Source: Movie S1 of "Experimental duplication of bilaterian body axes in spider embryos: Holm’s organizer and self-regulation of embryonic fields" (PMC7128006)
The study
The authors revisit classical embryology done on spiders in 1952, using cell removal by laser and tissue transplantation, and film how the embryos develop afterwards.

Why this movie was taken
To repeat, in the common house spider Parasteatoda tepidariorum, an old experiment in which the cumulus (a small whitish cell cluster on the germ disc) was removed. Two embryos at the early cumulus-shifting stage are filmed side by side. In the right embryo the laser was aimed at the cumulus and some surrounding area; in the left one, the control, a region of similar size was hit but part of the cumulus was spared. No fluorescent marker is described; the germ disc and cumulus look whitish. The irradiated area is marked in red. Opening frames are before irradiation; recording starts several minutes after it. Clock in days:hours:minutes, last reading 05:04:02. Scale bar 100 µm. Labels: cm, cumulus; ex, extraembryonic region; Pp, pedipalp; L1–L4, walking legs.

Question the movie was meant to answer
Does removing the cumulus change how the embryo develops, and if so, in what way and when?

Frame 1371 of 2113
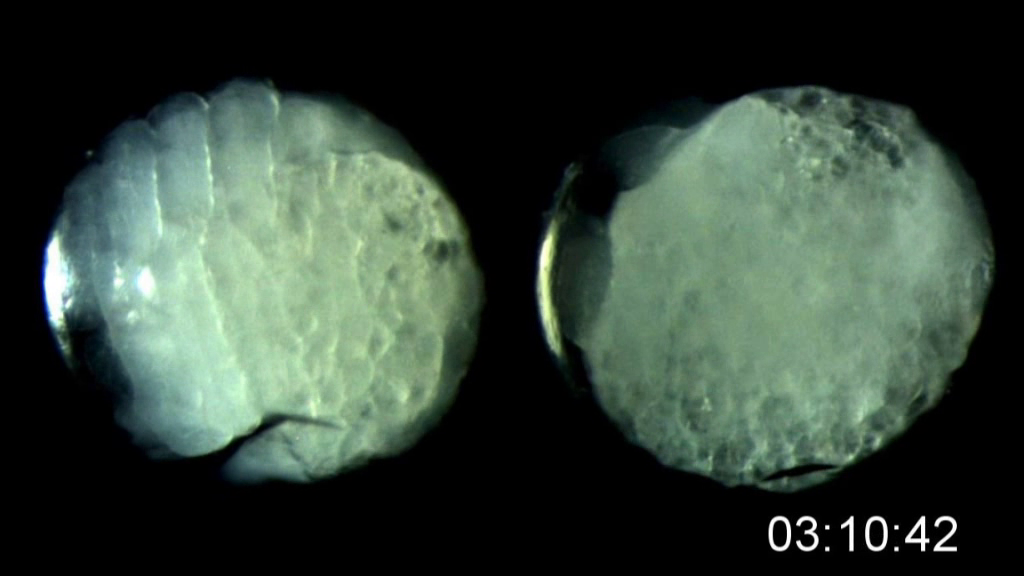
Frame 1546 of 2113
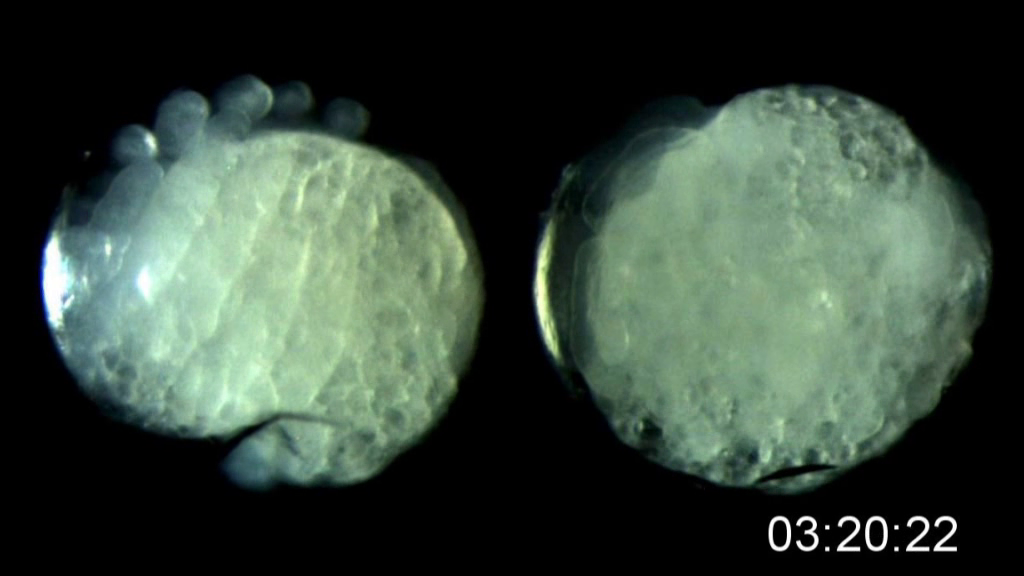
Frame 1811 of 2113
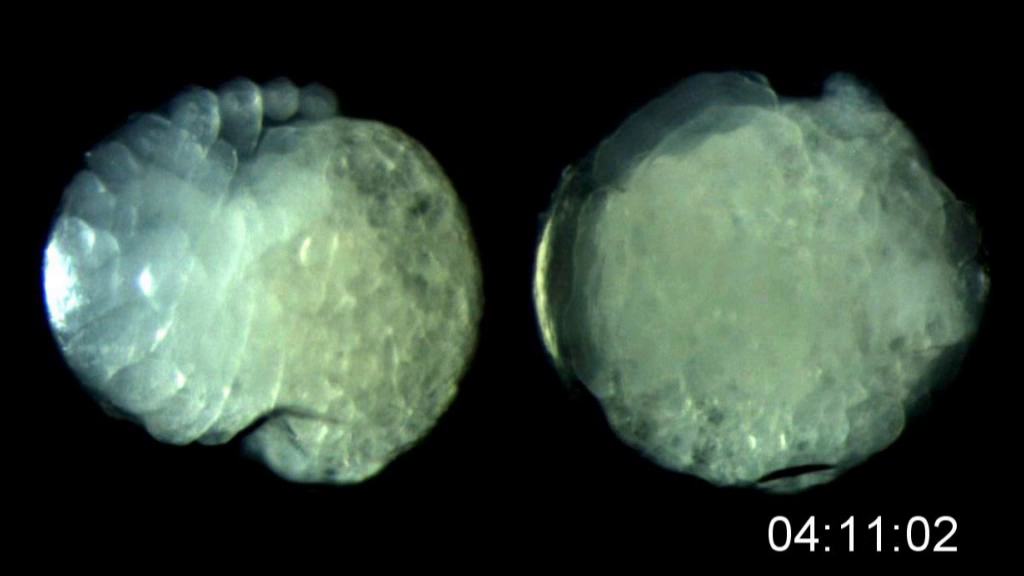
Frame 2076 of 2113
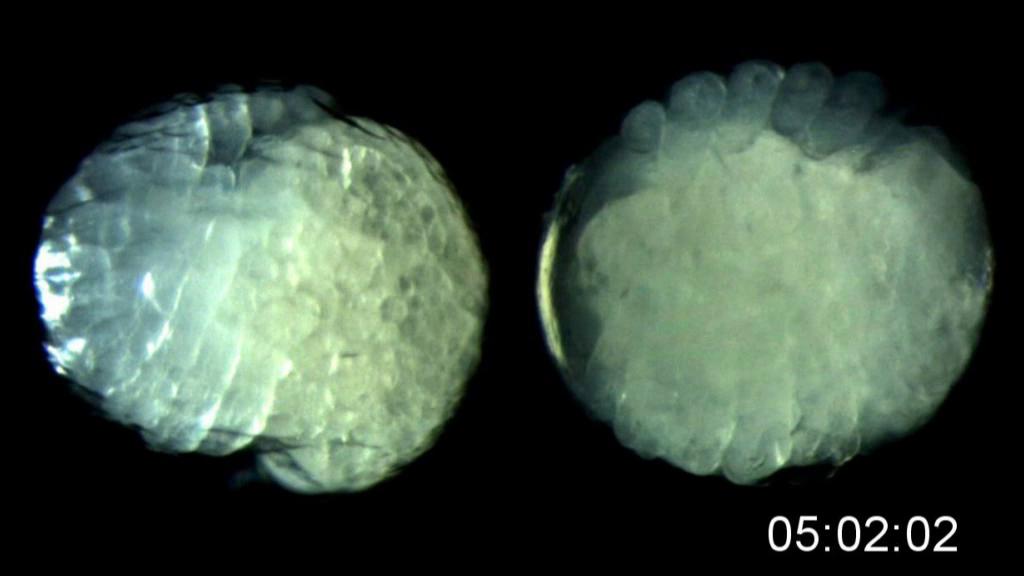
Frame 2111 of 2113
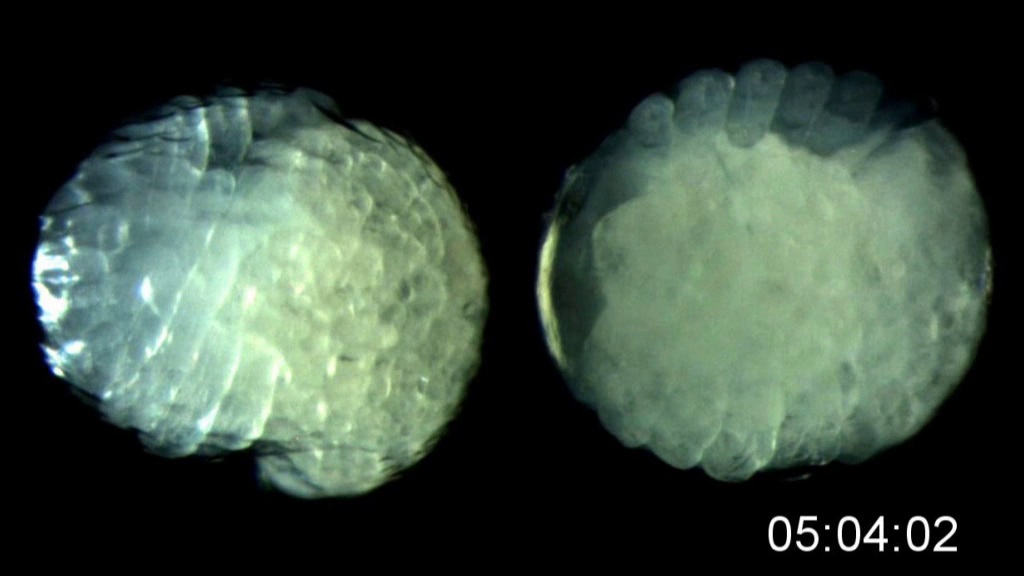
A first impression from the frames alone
Embryo without a visible cumulus ends with two facing limb rows, resembling a late bilateral plan. Early on this embryo shows no migrating cumulus and no one-sided dorsal opening. Late frames nevertheless show serial lobes along one edge (five or slightly more by frames 2050-2111), a second row on the opposite edge, and a broad yolk-filled face with no limbs. A normal embryo seen from the dorsal side would look similar. An obliquely viewed ring of limbs would also fit. If the plan is bilateral, the cumulus sets when or how reliably the axis forms rather than whether it can form. Late recovery of an axis is known in some Ets4-depleted embryos (PMC5574703), so the idea is plausible but unproven here.

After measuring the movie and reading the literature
Spider embryo without its cumulus recovers late
One spider embryo whose signalling cell cluster was targeted by a laser stayed round and symmetric for about a day, then opened on one side and grew two rows of legs, a late recovery that the authors themselves report.

In spiders the cumulus moves from the germ disc centre to its rim and there starts the dorsal opening that turns a round disc into a two-sided embryo. The first reader saw the right embryo, whose cumulus was targeted by laser, end with two facing limb rows, and suggested that the cumulus sets the timing or reliability of the axis.

What cannot be tested comes first. This is one embryo, seen from one side, without stain. Nobody checked cell by cell that the cumulus was gone; the method was 12 laser pulses.

What is seen: about five regular lobes on the upper edge at frames 2049-2109, and a less certain lower row of about four. The same measurement finds the control's leg row and no row before limbs. The view appears only after a late turn or sweep of the limbs, so the reader's starting frame is too early. Symmetry also broke much earlier than the reader implied: texture asymmetry is mostly 0.04-0.07 for 20 h, 0.16 at 27 h and 0.32 or more from 36 h, while the control shows its extraembryonic region by about 10 h. The caudal lobe moves aside as a yolky area opens. A full ring of limbs is unlikely, though the far side was never seen.

The source paper already says this. Its text and legends state that the right embryo, with a delay, develops dorsoventral asymmetry and a rather normal body. Fig. 2 labels its axis and shows one body on day 7. The discussion concludes that no visible cumulus shift is essential and proposes faint signalling over a longer time. Late recovery is also known after Ets4 knockdown. The movie supports an axis without a visible cumulus shift; it does not show an axis without cumulus cells.

One detail remains undiscussed in the passages read. The irradiated area lay at +60 degrees and the later opening at about -74 to -94. I first called these nearly opposite. Measured turning of 15-22 degrees cuts the gap to about 120-130, the first asymmetry at 24 h is only about 80 degrees away, and projected directions swing widely in the control as well. 'Opposite' is withdrawn; only 'not on the original side' survives, in one embryo. A second yolky gap near 50 h is likewise a single event. Neither other movie repeats the experiment. Repeated ablations with wound-only controls and pMad or sog staining at 24-30 h would settle both cause and direction.

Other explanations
1) Continuous ring of limbs seen obliquely (0.05). Against: strong one-sided asymmetry for a day, no regular row on the right edge at frames 2049-2109, single body in Fig. 2j. For: far side never seen, lower row less clear.
2) Surviving or dispersed cumulus cells (about 0.55; compatible with bilaterality). For: 12 pulses in a small area, no cell-level check; authors propose 'a faint signaling activity'. Against: no migrating cumulus is seen.
3) Partial twinning (0.05). For: second yolky gap near 50 h. Against: two limb rows and one body, unlike the twins in S2, S3 and Fig. 4.
4) Wound, tape contact or egg turning sets the apparent direction of opening. Cannot be excluded with one embryo; measured turning is up to 33 deg.

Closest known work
Nearest: PMC7128006 (source, opened), same embryo, same observation and same conclusion; nothing of the main finding is left as new. PMC5574703 (opened): Ets4-knockdown embryos stay radial, then re-establish a DV axis at stages 8-9 (71% recovery in one cocoon, n = 66); same kind of recovery, different intervention. PMC7128004 (opened at passages): cites Holm 1952 and the source on cumulus removal. PMC7082966 (opened at passages): reviews laser ablation and self-regulation, citing the source. Holm 1952: not opened, known only through the source. Left over: only the unscored direction of the late opening, in one embryo.

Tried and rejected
My first claim that the opening lies 150-165 deg from the ablated spot: withdrawn after measuring turning. Optical flow for the late turn was too noisy, so that turn rests on viewing. The first contour count took clock digits as lobes and was redone. The bright-spot tracker jumped at frame 301 and probably follows debris after irradiation; the red overlay was used instead. Upper-right texture at frames 593-753 includes debris and disc rim, and values after 1105 follow a colour change, so only the rise from 993 to 1073 is used. No automatic onset was taken from the control, whose texture is affected by labels, debris and a fold. Six searches found no paper scoring the direction of recovery.

